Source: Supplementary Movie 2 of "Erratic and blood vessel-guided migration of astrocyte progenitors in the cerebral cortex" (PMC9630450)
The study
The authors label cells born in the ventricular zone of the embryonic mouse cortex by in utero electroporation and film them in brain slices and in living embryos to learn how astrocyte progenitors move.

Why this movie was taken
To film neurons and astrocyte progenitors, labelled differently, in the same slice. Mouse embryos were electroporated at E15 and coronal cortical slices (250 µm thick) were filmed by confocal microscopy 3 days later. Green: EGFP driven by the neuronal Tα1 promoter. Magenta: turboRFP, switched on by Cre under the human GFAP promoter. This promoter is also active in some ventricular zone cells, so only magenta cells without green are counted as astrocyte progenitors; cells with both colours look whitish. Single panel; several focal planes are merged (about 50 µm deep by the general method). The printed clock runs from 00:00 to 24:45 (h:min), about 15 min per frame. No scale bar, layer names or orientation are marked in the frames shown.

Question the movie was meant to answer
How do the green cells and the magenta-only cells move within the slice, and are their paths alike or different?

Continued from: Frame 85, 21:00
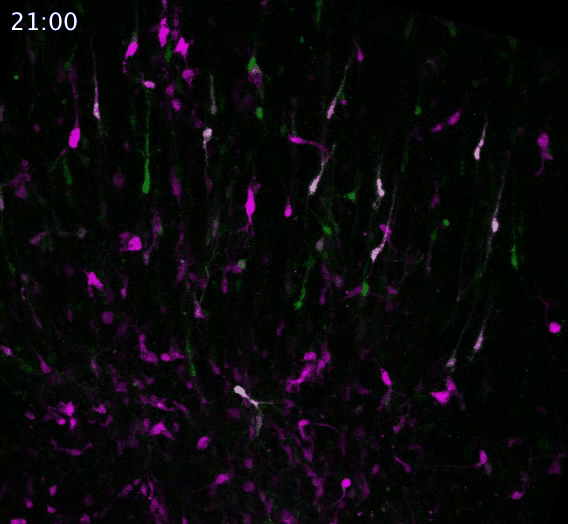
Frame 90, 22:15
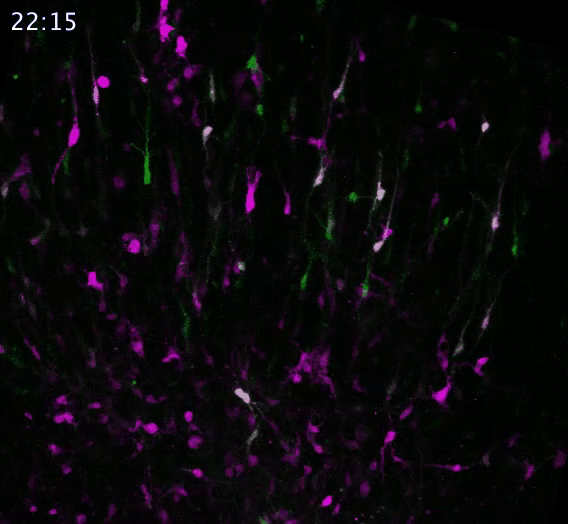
The turboRFP-only cells are mostly reversing or crossing the radial axis, while neuron-like cells keep climbing. At one lateral edge of the slice, a rounded turboRFP-only cell unfolds, sends a long process obliquely ventricle-ward and travels along it for several soma lengths, mostly after 21:45, so here protrusion precedes translocation. At the deep border another drops straight ventricle-ward in the same period, and a deeper one slides sideways along a process it already had. Near the top, the cell that had turned radial and climbed slips back obliquely and rounds up by 22:00, so its ascent was not a commitment.

The plump mid-slice cell withdraws its ventricle-ward foot and spreads its forked pia-ward front again with little body movement, probably probing anew.

Several double-labelled cells and a Tα1-EGFP neuron advance up to about a soma length along radial paths; one double-labelled cell becomes compact as it rises. The bright deep double-labelled soma stays put while the dim body below shifts ventricle-ward, further supporting two cells.

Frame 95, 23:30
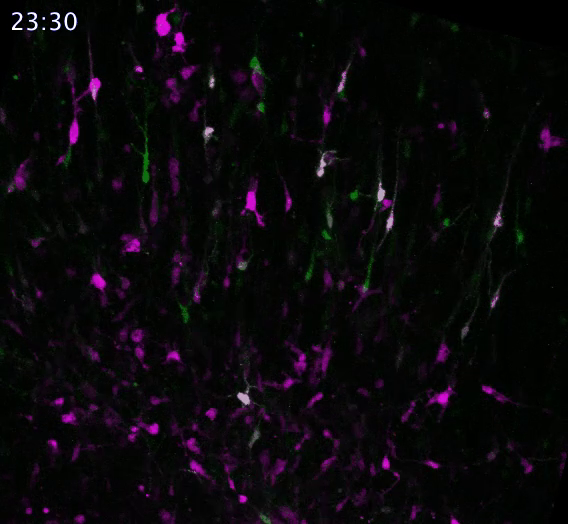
The turboRFP-only cells again change axis and even reverse polarity, while neuron-like cells keep climbing. Deep on one flank of the slice, a compact turboRFP-only cell extends ventricle-ward, shifts a little that way, then from 23:00 swings almost sideways behind a long lateral process. Nearer the ventricle, another first extends a ventricle-ward process, then draws its soma along it, mainly between 23:00 and 23:15, and a sideways neighbour slides laterally. The plump mid-slice cell lets its forked pia-ward front shrink to a frayed stub and from 22:45 builds a thick ventricle-ward foot, probably a change of leading side, though its soma has hardly moved. Near the top, the rounded cell sends out an oblique process and shifts sideways across a double-labelled cell.

Three double-labelled cells climb about one to two soma lengths along radial processes. One turboRFP-only cell beside them also appears to rise, so ascent remains shared. The bright deep double-labelled soma sprouts fine processes around itself without migrating, while the dim body below stays separate.

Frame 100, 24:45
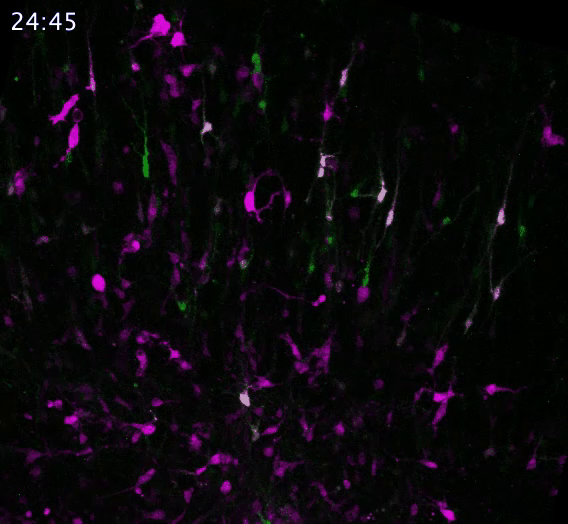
The last interval repeats the contrast seen throughout: turboRFP-only cells change course, while most double-labelled, neuron-like cells above the deep border stay radial. The clearest traveller probably starts beside a double-labelled climber, follows its ventricle-ward process for several soma lengths, fastest before 24:00, then slows and extends a long sideways process. Protrusion again precedes soma movement. Beside the bright deep double-labelled cell, another draws its body sideways along an existing process, mainly after 24:15. Near the top, one slides obliquely ventricle-ward and parts from the double-labelled cell it had overlapped.

The plump mid-slice cell sends fine arms toward a neighbour from about 24:15; by 24:45 two curved processes reach it and close a loop, with its soma almost still, so its ventricle-ward foot did not set a route. The loop may mark contact, but overlap is possible.

Most neuron-like cells advance less than a soma length. Across the movie, the populations share radial climbing, but turboRFP-only cells above the deep border add ventricle-ward and lateral moves more often; near the ventricle both go in many directions. Different adhesion or guidance could explain this; neither is visible here.

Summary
The developing cortex is dispersing newborn cells, and the two labelled populations use overlapping but different styles of movement. Neuron-like cells (Tα1-EGFP or double-labelled) mostly extend a radial process toward the presumed pia and draw the soma along it intermittently: one shortened its process as it climbed by 02:00, and a deep one jumped at 02:30–03:00. Some first pass through sideways or stellate forms near the deep border (06:00–08:30), consistent with the known multipolar phase, in which young neurons also move sideways, up and down (PMC4231986).

TurboRFP-only cells also climb radially; one rose about ten soma widths between 06:00 and 20:00. They also round up, branch, veer and reverse. One mid-slice cell surged pia-ward by 06:00, then slid back three to four soma widths from 10:15 to 13:00 and sent a process sideways. Another probably dropped several soma lengths at 14:15–15:00; one at the deep border slid sideways, climbed fast at 16:00–16:30, then turned sideways again. This continued to 24:45 while neuron-like cells above the deep border stayed largely radial. Repeated probing, release and re-gripping would explain it, but adhesion, cytoskeleton and guidance cues are unlabelled.

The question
The paths overlap but are not alike, at least above the deep border. In drift-corrected automatic tracks, among 2 h shifts larger than about 0.8 soma width there, 85% were pia-ward for Tα1-EGFP cells (52 tracks; 95% interval 76–92%), 78% for double-labelled cells (51 tracks; 66–88%), but only 51% for turboRFP-only cells (56 tracks; 35–65%). TurboRFP-only shifts were ventricle-ward in 30% and lateral in 19%, against 9–16% and 6% in the other two groups. Nearest the ventricle the groups did not separate (double-labelled 50%, turboRFP-only 43% pia-ward), as expected if young neurons there are still multipolar, though crowding makes links less safe. Clear two-way reversals within one track were not more frequent in turboRFP-only cells; tracks often break when shape changes, so the difference lies in direction mix rather than a counted reversal rate. Merged focal planes, 15 min sampling and slice drift make some identities only probable. Faint EGFP could be missed, so some turboRFP-only cells may be neurons. Substrates and fate remain unseen.

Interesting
1. One turboRFP-only mid-slice cell sat round until 07:00, slid ventricle-ward about five soma widths while still rounded (07:00–14:00), grew a pia-ward process by 16:15, rose about two widths by 20:15, then probed at both ends, moving little. The path is fairly certain; adhesion sampling is a guess, and the round slide may hide thin processes. Image F-actin, centrosome and adhesion reporters together, then block integrins.

2. That cell and a neighbour form a loop of curved processes between 24:15 and 24:45. They may touch or surround an unlabelled vessel; overlap is equally possible, so confidence is low. Vessel labelling, single-plane stacks and sparse two-colour turboRFP-only cells would separate these.

3. A bright double-labelled cell at the deep border stays near one place for many hours while remodelling processes (about 12:00–24:45). It could be a prolonged multipolar neuron, a mixed-identity cell or a damaged one. Its staying put is fairly certain, though a second cell overlapped it. Post-imaging neuronal, astrocyte and death markers, with longer filming, would test this.

